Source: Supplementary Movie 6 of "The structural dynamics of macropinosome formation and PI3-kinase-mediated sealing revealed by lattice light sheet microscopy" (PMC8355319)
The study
The authors film living mouse macrophages in 3D to follow the plasma membrane and PI3-kinase (PI3K) activity during macropinocytosis, the uptake of fluid into large vesicles, and test what growth factor, LPS and a PI3K inhibitor do to it.

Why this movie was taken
It is the drug-treated counterpart of a movie of an untreated cell. A fetal liver macrophage was treated with the broad-spectrum PI3K inhibitor LY294002 (50 µM, 30 min before imaging, and kept in the bath). Four panels show the same region, left to right: isosurface of the membrane probe (blue-grey), both probes merged, AktPH-mScarlet alone (magenta; binds PIP3 and PI(3,4)P2, the products of PI3K), and membrane-targeted mNeonGreen alone (green). The colour panels are volumetric intensity renderings. The region is 10 x 12 x 10 µm, cropped from a cell, about 6.15 s per volume; the printed clock (min:s) runs from 00:00 to 07:35. No scale bar is visible in the frames provided.

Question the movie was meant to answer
How do the membrane surface and the AktPH signal behave over time in a cell treated with the inhibitor?

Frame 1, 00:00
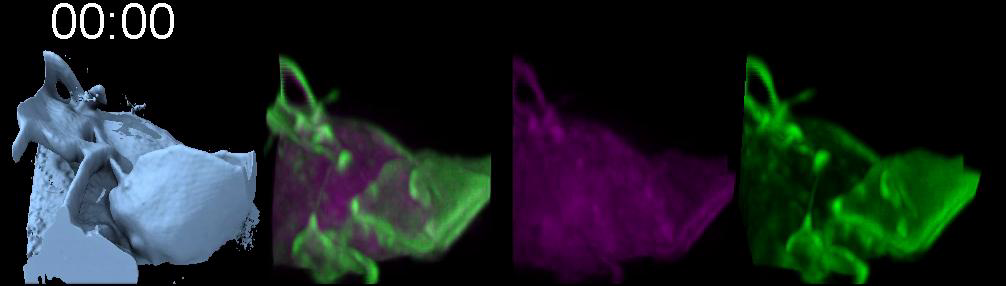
This macrophage still carries ruffles and folds at its surface after 30 minutes in LY294002, and its PI3K reporter picks none of them out strongly from the cell body. Macrophages normally sample fluid by pushing actin-driven sheets out of the plasma membrane; some of these curl or fuse into cups that seal as macropinosomes. In other work, class I PI3K makes PIP3 in the cup membrane, which recruits proteins that reshape actin and help the cup close, and phosphatases then convert some of it to PI(3,4)P2. AktPH binds both lipids, so it should move from cytosol to membrane wherever they accumulate. The movie asks which part of this sequence survives when PI3K is blocked: protrusion, cup shaping, or lipid signalling.

Here the membrane probe outlines a looped protrusion enclosing an opening, upright folds and a broad, smooth surface beside them, so the cell can hold an elaborate shape under the drug. AktPH is spread through the cell body, as expected of unbound cytosolic probe, and fills the loop at roughly the same brightness, with only its brightest strand reaching about one and a half times the body. That fits low PIP3/PI(3,4)P2, though a little residual lipid binding is possible and a single frame cannot exclude brief bursts. Nor can it show whether these folds are moving or closing; the straight outer faces are crop edges.

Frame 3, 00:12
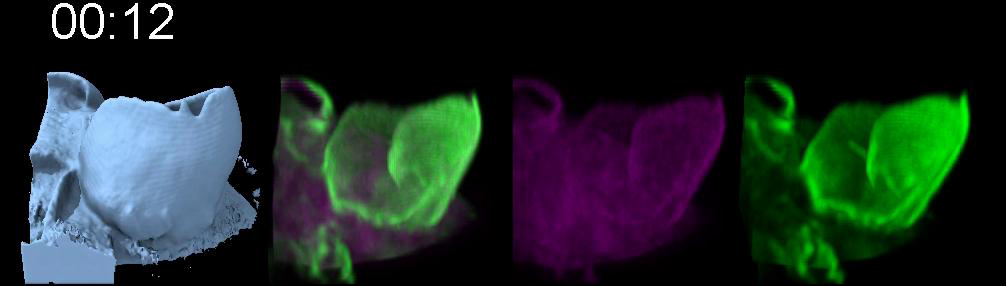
The macrophage is raising and widening a large membrane sheet within 12 seconds, so LY294002 has not stopped its surface from protruding. The broad surface I described earlier now reads as the outer face of this sheet: its upper edge has climbed above the cell body, and a notched rim opens onto a hollow behind it. The membrane probe shows a second curved wall inside, making the structure cup-like, but nothing shows it sealing. Meanwhile the looped ruffle beside it loses its opening and a curled fold takes its place, so neighbouring ruffles are remodelling too.

Actin polymerisation probably drives this growth; Rac and Arp2/3 can act without high PIP3, though actin is not labelled here. AktPH faintly traces the sheet's edges without strongly enriching there. That could be cytosolic probe in membrane folds seen edge-on, or a little residual lipid binding. Protrusion and large-scale curvature therefore persist under the drug; whether the cup can close remains open.

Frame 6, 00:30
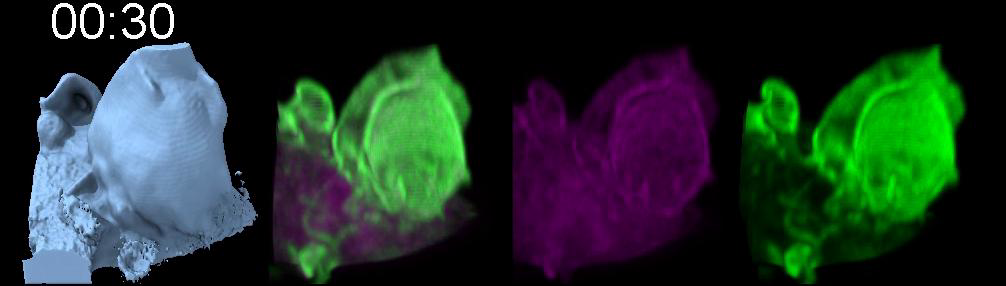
The macrophage is drawing the mouth of its large cup together while the walls keep rising, so LY294002 has blocked neither growth nor the narrowing that precedes sealing. The opening gapes at 00:18, shrinks to a slanting slit by 00:24, and is lost from view at 00:30, when a crease marks the taller, tapering top. The rim has probably folded inward, bringing opposing membranes together, but sealing also requires membrane fusion. The isosurface can merge sheets that merely touch, and the flat facet at the top looks like a crop edge, so the cup may still be open.

The membrane probe outlines a large rounded compartment inside, probably the cup's lumen. AktPH traces the same contour faintly, without an obvious burst as the mouth narrows, which argues against strong PIP3/PI(3,4)P2 build-up at this step, though not against a low residual level. The neighbouring curled fold has become a smaller hollow pocket, so cup-like shaping is not unique to the large sheet.

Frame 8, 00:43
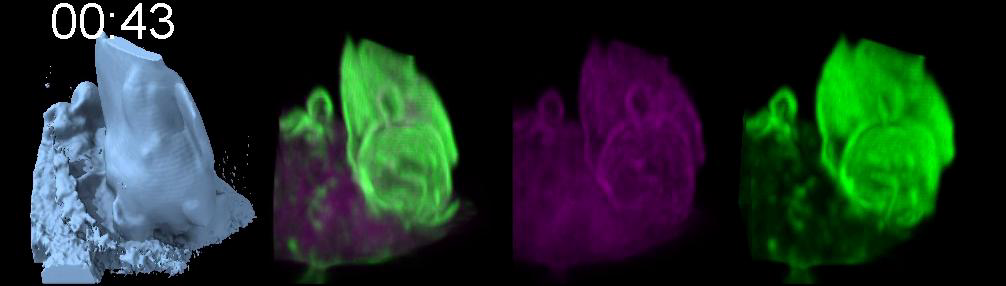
The macrophage now separates a rounded compartment from the sheet above it, the shape expected of a cup becoming a macropinosome despite LY294002. The crease left at the mouth persists at 00:36 but is smoothed over by 00:43, so the rim has probably folded flat or merged there. The large compartment meanwhile becomes shorter and rounder and sits lower, toward the cell body, while curved folds appear within its outline. Its wall may be buckling as fluid leaves through a remaining opening, or surplus membrane may be crumpling after closure; the sheet still runs into the crop edge, so sealing is unproven.

Just above it, a small ring emerges near the former crease, probably a second fluid pocket pinched between folding sheets. AktPH outlines this ring a little more clearly than the surrounding sheet, but the membrane probe rings it too, so stacked membrane or residual lipid binding could explain it. The neighbouring pocket also contracts into a small loop.

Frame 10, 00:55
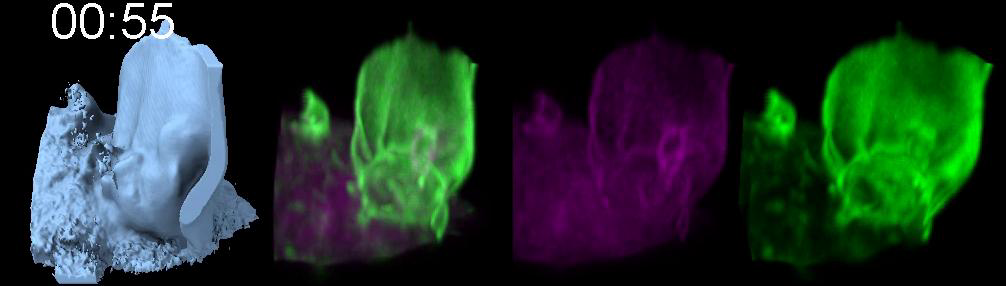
The macrophage lets the front of its tall cup sink while the rear sheet stays up and spreads, so the narrowed mouth was not a lasting seal across the whole structure. At 00:49 a dimpled bulge stands out from the front; by 00:55 it sits near the cell body and the rear sheet rises behind it as a broad, thin wall. The front has probably collapsed or retracted. The large compartment below becomes lower and more irregular, as if losing fluid or crumpling, though closure beneath the sheet remains possible.

The small ring moves down with the bulge, and AktPH now outlines it better than any nearby membrane, at about twice the brightness of the cell body, up from about one and a half times at 00:43. The membrane probe is hardly brighter there than in the surrounding sheet. This weakens my stacked-membrane explanation and favours a local pool of PIP3/PI(3,4)P2, probably from incomplete inhibition or slow lipid turnover, although the sheet in front makes the two signals hard to compare. It is probably a small vesicle or closing pocket. The neighbouring loop loses its clear lumen, becoming a compact tuft.

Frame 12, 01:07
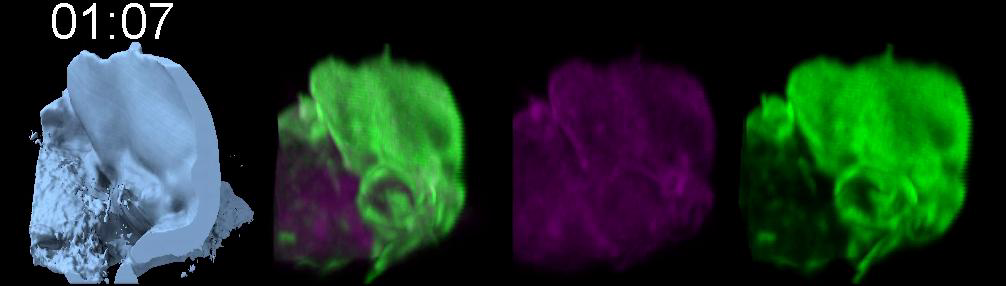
The macrophage now spreads the rear sheet into a broad fan and swings it over toward the neighbouring ruffle, while the collapsed front keeps subsiding. The sheet widens first, by 01:01, then leans until its edge meets or overlaps that ruffle. Continued actin assembly along the rim probably drives the spreading, and a spike on the rim may be an actin bundle. Because the sheet runs into the crop edge, some of the widening may be membrane moving into the region.

Beneath it, the crumpled compartment gives way to a smaller, rounder membrane ring with a clear dark centre, wrapped by curved folds. It may be the old lumen drawn in or a freshly curled fold, so complete loss of fluid now looks less certain; closure is unproven.

The small AktPH ring is still sharp at 01:01, and by 01:07 it has shrunk to a tight, nearly closed spot that keeps most of its brightness, about 1.7 times the cell body. The pocket is therefore probably contracting while its membrane stays reporter-rich, rather than simply losing its lipids. The larger ring shows only a faint AktPH outline, so its rounding involves no comparable enrichment.

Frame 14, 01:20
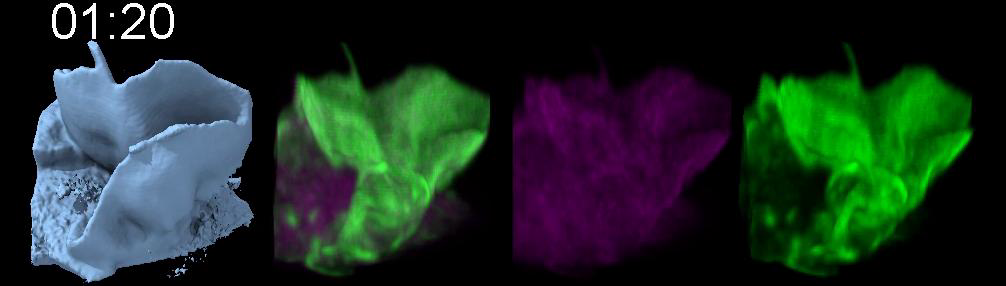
The macrophage now shows a wide, open cup, with the rear sheet bowing backward into a bowl and a front wall facing it. The sheet hollows by 01:13, and by 01:20 the front wall has its own free rim, with a deep gap between the walls. Growing a wall this large within one 6-second volume would be very fast for actin polymerisation, so existing membrane has probably swung inward from beyond the crop edge. My 01:07 reading of a single leaning fan therefore looks incomplete: the flat crop face probably hid part of this cup.

The rim spike lengthens into a thin, filopodium-like process, probably an actin bundle still extending under LY294002.

The small AktPH-rich spot is no longer distinct by 01:13, one volume after it was still bright; its lipids may have been turned over, or the pocket may have flattened or moved out of view. Below the cup, the rounded compartment keeps its outline at 01:13, then its clear centre shrinks and folds cross it, suggesting emptying or crumpling, although overlapping membrane could look similar. AktPH traces it only faintly at 01:13 and barely at 01:20, and does not strongly mark the new rim, so a broad open cup persists without obvious PIP3/PI(3,4)P2 enrichment.

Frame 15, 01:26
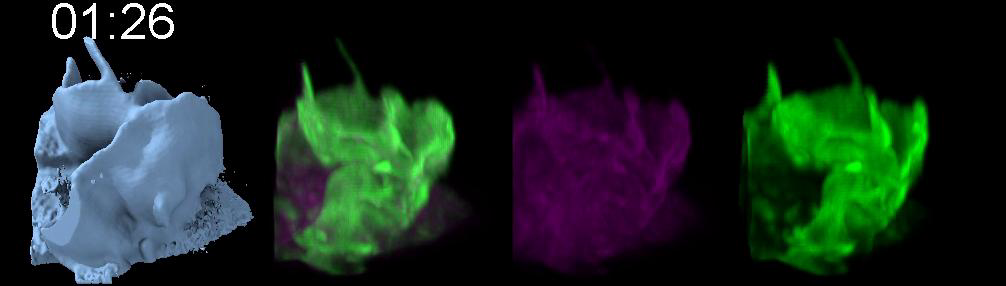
The macrophage now folds its wide cup inward, so LY294002 still lets it draw large walls together. The front wall stands higher and leans toward the rear sheet, hiding most of the bowl, while the far side of the cup pulls in. The mouth stays open at the near end, so this is narrowing rather than sealing. Probably the existing walls are swinging and buckling more than growing, since the side margin retreats as the front rim rises.

A second spike now stands at the rear sheet's corner beside the first, probably another actin bundle or a fold of rim drawn to a point.

Below, the rounded compartment loses its outline, leaving creased membrane and a compact bright spot. That favours collapse over a stable macropinosome, though overlying folds could hide it. AktPH traces the infolded walls and new spike more clearly than before, but the membrane probe is bright there too, so stacked membrane explains this at least as well as PIP3/PI(3,4)P2.

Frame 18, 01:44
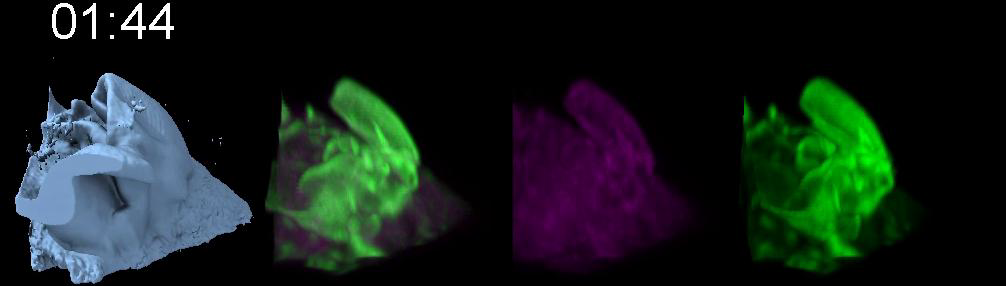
The macrophage takes its wide cup apart rather than sealing it, so the infolding I described at 01:26 now looks like the start of a collapse. The rear sheet narrows toward the base of the long spike by 01:32 and has mostly given way by 01:38. The far walls then gather into a dome, and by 01:44 into a tall, rolled sheet leaning over the cell. The long spike survives until 01:38, then is gone; it probably retracted or folded into the roll. The near rim curls outward into a shelf.

Beside the roll's base, an irregular membrane loop at 01:38 gives way to a small, rounder ring with a clear centre by 01:44. This may be a remnant of the rear sheet pinching off as a vesicle, or a curled fold in cross-section; closure is unproven. AktPH shows no distinct ring there and only faintly follows the membrane-rich roll, so this reshaping again proceeds without obvious PIP3/PI(3,4)P2 enrichment.

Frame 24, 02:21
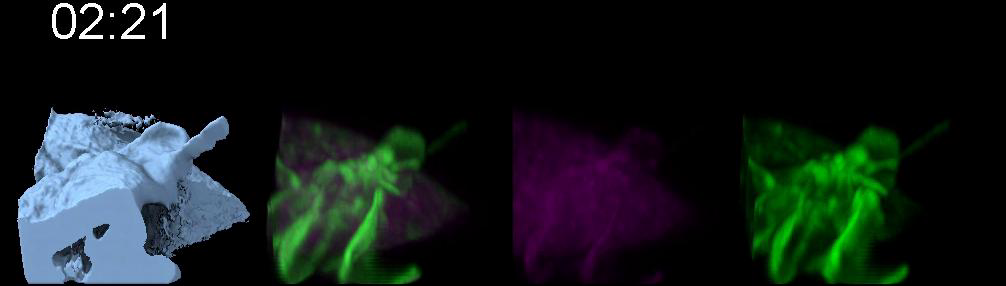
The macrophage rebuilds a tall, hollow wall and then lets it fall, so the roll at 01:44 was a passing fold rather than the cup's final collapse. The roll opens into a broad sheet by 01:57 while the near shelf arches over and sinks. By 02:09 the sheet is a pointed hood over a deep, open cavity. The descent is faster: the hood sweeps sideways into a narrow peak at 02:15, then drops within one volume to a small scooped ruffle and a thin process. Loss of actin support or rearward pulling probably lets it fold down.

The cavity is largely covered by 02:21, but the membrane probe resolves slanting folds rather than a rounded vesicle, so the isosurface may be merging crowded walls. The small ring from 01:44 cannot be followed as a stable vesicle.

AktPH traces the hood's margins until 02:15, where membrane is also bright, then fades as it drops. The thin process carries almost none. Folded membrane explains this at least as well as residual PIP3/PI(3,4)P2.

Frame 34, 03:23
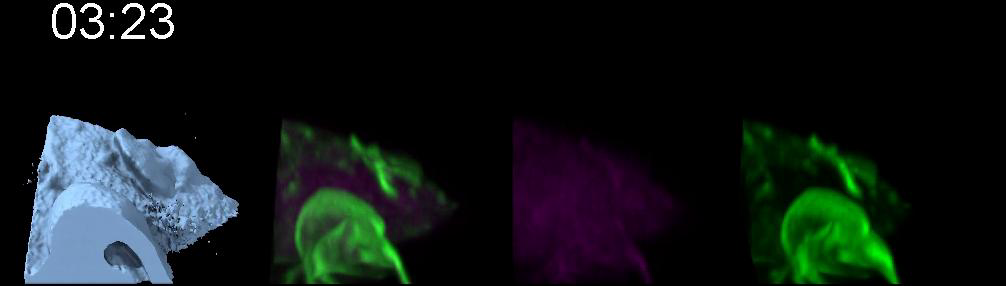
The macrophage spreads a large, smooth-walled structure out of its folds and loses it within seconds, then starts fresh ruffles on bare cell surface. By 02:34 a rounded wall bulges from the cell's side, and at 02:40 the membrane probe shows a bright outline around a dim, even interior. AktPH there is only about a quarter as bright as in the cell body, so this is not a cytoplasm-filled bleb. It could be a thin-walled, fluid-holding cup seen through its walls, or a thin sheet seen face-on along the crop face. By 02:52 it has given way to a folded sheet overhanging a hollow. A sealed macropinosome would not usually vanish so fast, so nothing here suggests stable closure.

The remaining sheet curls from a two-lipped scoop at 03:04 into an arched hood with a hollow beneath by 03:23. Behind it, the cell body lies exposed; separate small bumps rise there by 02:58 and become a long ridge beside a furrow by 03:23, probably from new local actin assembly.

AktPH faintly follows the bulge's edge at 02:34, then barely at 02:40, and hardly marks the new ridge. Ruffle initiation therefore also persists without obvious PIP3/PI(3,4)P2 enrichment.

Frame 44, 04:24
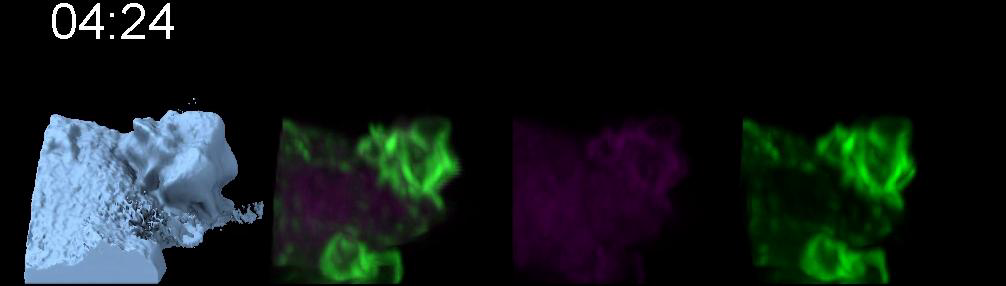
The macrophage turns its new ridge into a rounded dome in under half a minute, then crumples its surface, despite LY294002. The ridge rises into a tall, curved sheet by 03:35, then spreads and rounds by 03:41 into a dome that is broadest at 03:54. The membrane probe outlines two clear, probably fluid-filled lobes separated by an inner wall, as if neighbouring sheets had curled together. A pit remains at the base, so closure is unproven.

The dome then dents by 04:06 and crumples into notched folds by 04:24. Inside, however, the larger lobe shrinks without vanishing: it still encloses a clear centre at 04:18 and keeps a smaller one, crossed by folds, at 04:24. The cup has probably lost some fluid and actin support, or is being squeezed, rather than emptying outright. The older hood sinks to a compact, folded loop meanwhile.

AktPH traces the dome and its inner wall more clearly than the early ridge, at about one and a half times the cell body, with a distinct ring around the smaller lobe at 04:06. Cytosolic probe inside the thin walls could produce this, but modest residual PIP3/PI(3,4)P2 is possible.

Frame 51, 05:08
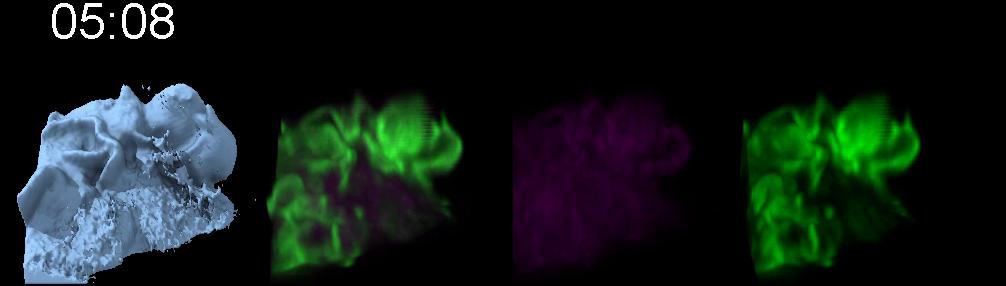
The macrophage starts new ruffles at several separate spots on its exposed surface until most of it is folded, so fresh protrusion still begins about five minutes into this recording under LY294002. By 04:37 small bumps dot the previously smooth cell body, at its far edge and across its middle, with smooth membrane between them and the dome; this looks like scattered initiation rather than a front advancing from the dome. They become curved ridges by 04:43, then join into tall, branching folds with hollows between them by 05:08. Local actin assembly probably raises each ridge before neighbours meet, though the broad flap at the crop edge may have moved in from outside.

The crumpled dome rounds up again by 04:43, so its crumpling was reversible. It then creases, and a sheet thrust out from its side at 05:01 curls into a rounded lobe within one volume. Nothing shows this lobe sealing.

AktPH outlines part of the dome at 04:55 and the lobe at 05:08, but hardly marks the new ridges. Curled, membrane-rich walls or residual PIP3/PI(3,4)P2 could explain the outlines; ruffle initiation again shows no obvious enrichment.

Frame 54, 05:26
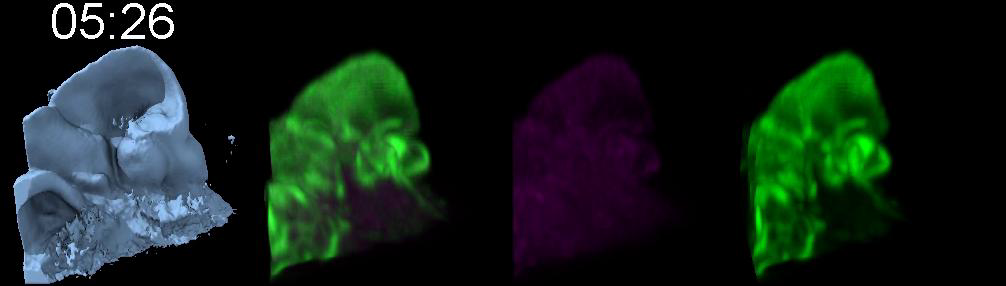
The macrophage builds another large cup in under 20 seconds, so LY294002 has not slowed it to a halt even late in the recording. The small peak beside the dome sharpens into a pointed sheet by 05:14 and curves upward by 05:20. By 05:26 it meets the dome's far wall as a broad hood around a deep, open bowl. Rim actin assembly probably drives this, though the blunt notch at 05:20 suggests part of the wall lay beyond the crop.

The dome itself is reshaped: a crescent lip lifts from its front by 05:14, then rounds into a bulge by 05:20 that persists. The lobe that curled at its outer side tightens into a small loop with a clear centre in the membrane probe, a candidate fluid pocket, but closure is unproven. Nearby ridges meanwhile broaden into smoother sheets, and the near flap hollows.

AktPH outlines this pocket in every volume from 05:14 to 05:26, at up to about one and a half times the cell body, and traces an inner fold at 05:20. The pocket's membrane signal is among the brightest in view, so stacked membrane could explain this as well as residual PIP3/PI(3,4)P2. The tall hood shows only diffuse signal, so large-cup construction again lacks obvious enrichment.

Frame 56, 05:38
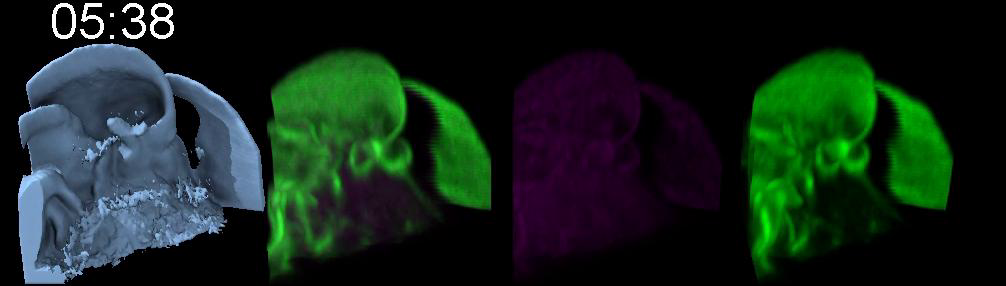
The macrophage sweeps a second large sheet up beside its hood, so wide protrusions still move fast under LY294002. The sheet fills previously empty space within one volume, by 05:32, then its upper edge reaches the hood's outer wall by 05:38, narrowing the gap between them. Growing that much membrane in 6 seconds is unlikely, and the sheet has a flat cut face, so an existing ruffle probably swung in from beyond the crop. The isosurface shows contact, not fusion.

The hood itself rounds into a deeper, broader bowl whose mouth stays open. Below it, the bulge I said persisted flattens by 05:32, while the membrane probe resolves two clear-centred loops side by side by 05:38. These could be small fluid pockets or paired curled folds; closure is unproven. The near flap's hollow meanwhile creases and narrows.

AktPH thinly traces the hood's outer wall and one loop, where membrane is also bright, and stays dim across the new sheet, giving no sign of strong PIP3/PI(3,4)P2 enrichment.

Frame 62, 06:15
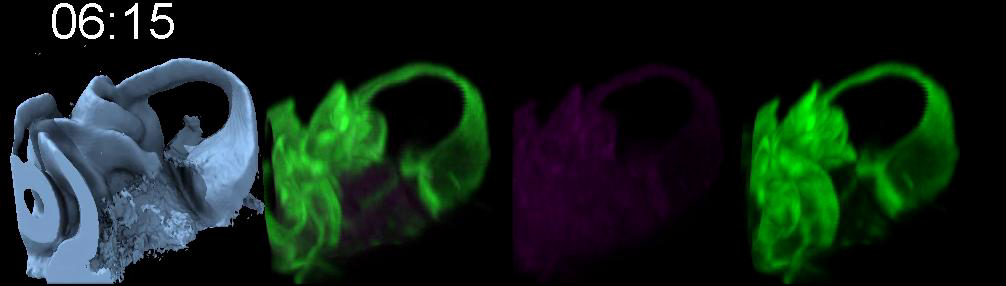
The macrophage crumples its tall hood while the second sheet stays attached and bows into an arch, so LY294002 again allows fast cup building but no demonstrated sealing. The hood's mouth narrows and its wall rolls into a rounded lobe by 05:51; this creases from 06:03 into a compact, tightly folded tuft by 06:15, probably as actin support fails. The sheet's persistent link to the shrinking hood makes true membrane continuity likelier than the mere contact I allowed at 05:38, though fusion is unproven. Its lower margin curls inward from 06:03 into a scoop. The widening opening under the arch has a jagged edge, so the crop may remove part of that wall.

The near flap grows into a tall sheet by 05:57, then rolls into nested layers around a hollow by 06:15, a scroll cut by the crop face rather than a proven vesicle.

AktPH thinly edges the rolled lobe and arch, without a burst as they curl, so rolling needs no obvious PIP3/PI(3,4)P2 enrichment.

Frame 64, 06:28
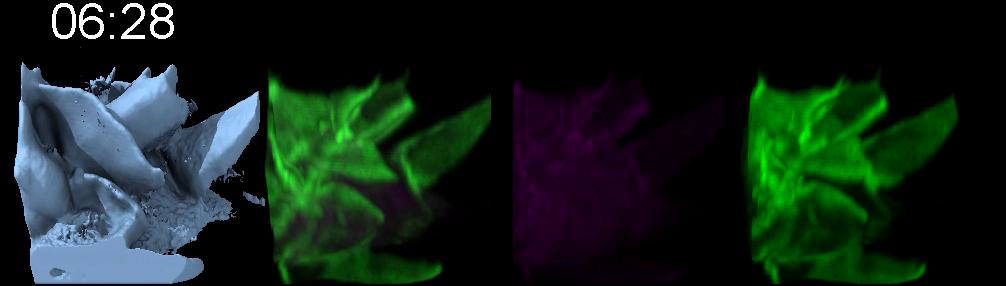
The macrophage loses the arch between its two sheets within one volume and unfurls the crumpled hood again, so neither the bridge nor the tuft was a step toward a sealed cup. By 06:21 the far sheet ends in a free edge, while a tapering process projects from the tuft, perhaps a remnant of the arch. The bridge may have parted and recoiled, or swung beyond the crop. This sudden loss weakens my 06:15 case for membrane continuity.

The membrane probe shows the tuft opening into a clear-centred oval lobe, then a broader sheet with a pointed rim by 06:28; the points may be actin bundles. The near scroll also unrolls into an open, curved wall, confirming that it was not a vesicle, as another flap enters or extends at the crop face.

AktPH outlines the oval lobe at 06:21 and the broader sheet's edges at 06:28 about equally well, with its brightest lines near twice the dimmed cell body. Because membrane is also bright there, residual PIP3/PI(3,4)P2 is possible but unproven.

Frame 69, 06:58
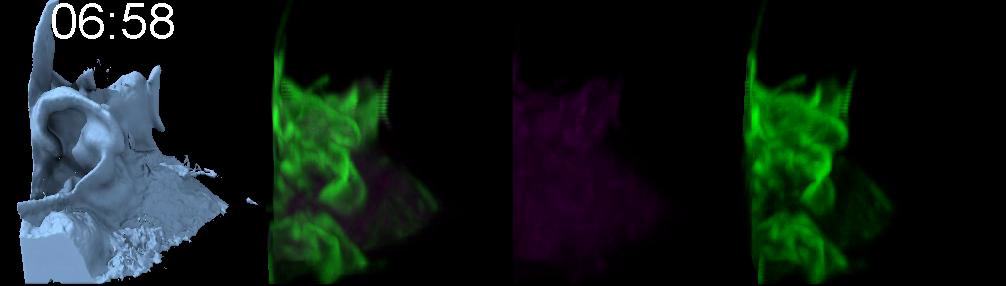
The macrophage folds down its far sheet while curling the near wall into a new round-mouthed cup, so LY294002 still permits cup shaping as older ruffles collapse. The hood and far sheet meet again by 06:34 and look like one wall by 06:40, though overlap could mimic a join. The far sheet then narrows to a fin, which abruptly gives way to a short upright remnant by 06:58. Its stepped edge in the membrane probe suggests it moved during the scan, fitting rapid folding or retraction rather than slow disassembly.

The near wall's long hollow rounds from 06:52, and its margin curls outward by 06:58, leaving an open cup. Behind it, two slender processes rise by 06:40 and one tall process remains by 06:52, probably supported by bundled actin. The low flap retracts into folds.

AktPH edges the joined sheets and fin through 06:52, but does not clearly mark the new cup's rim. Its rounding therefore needs no obvious PIP3/PI(3,4)P2 enrichment; sealing remains undemonstrated.

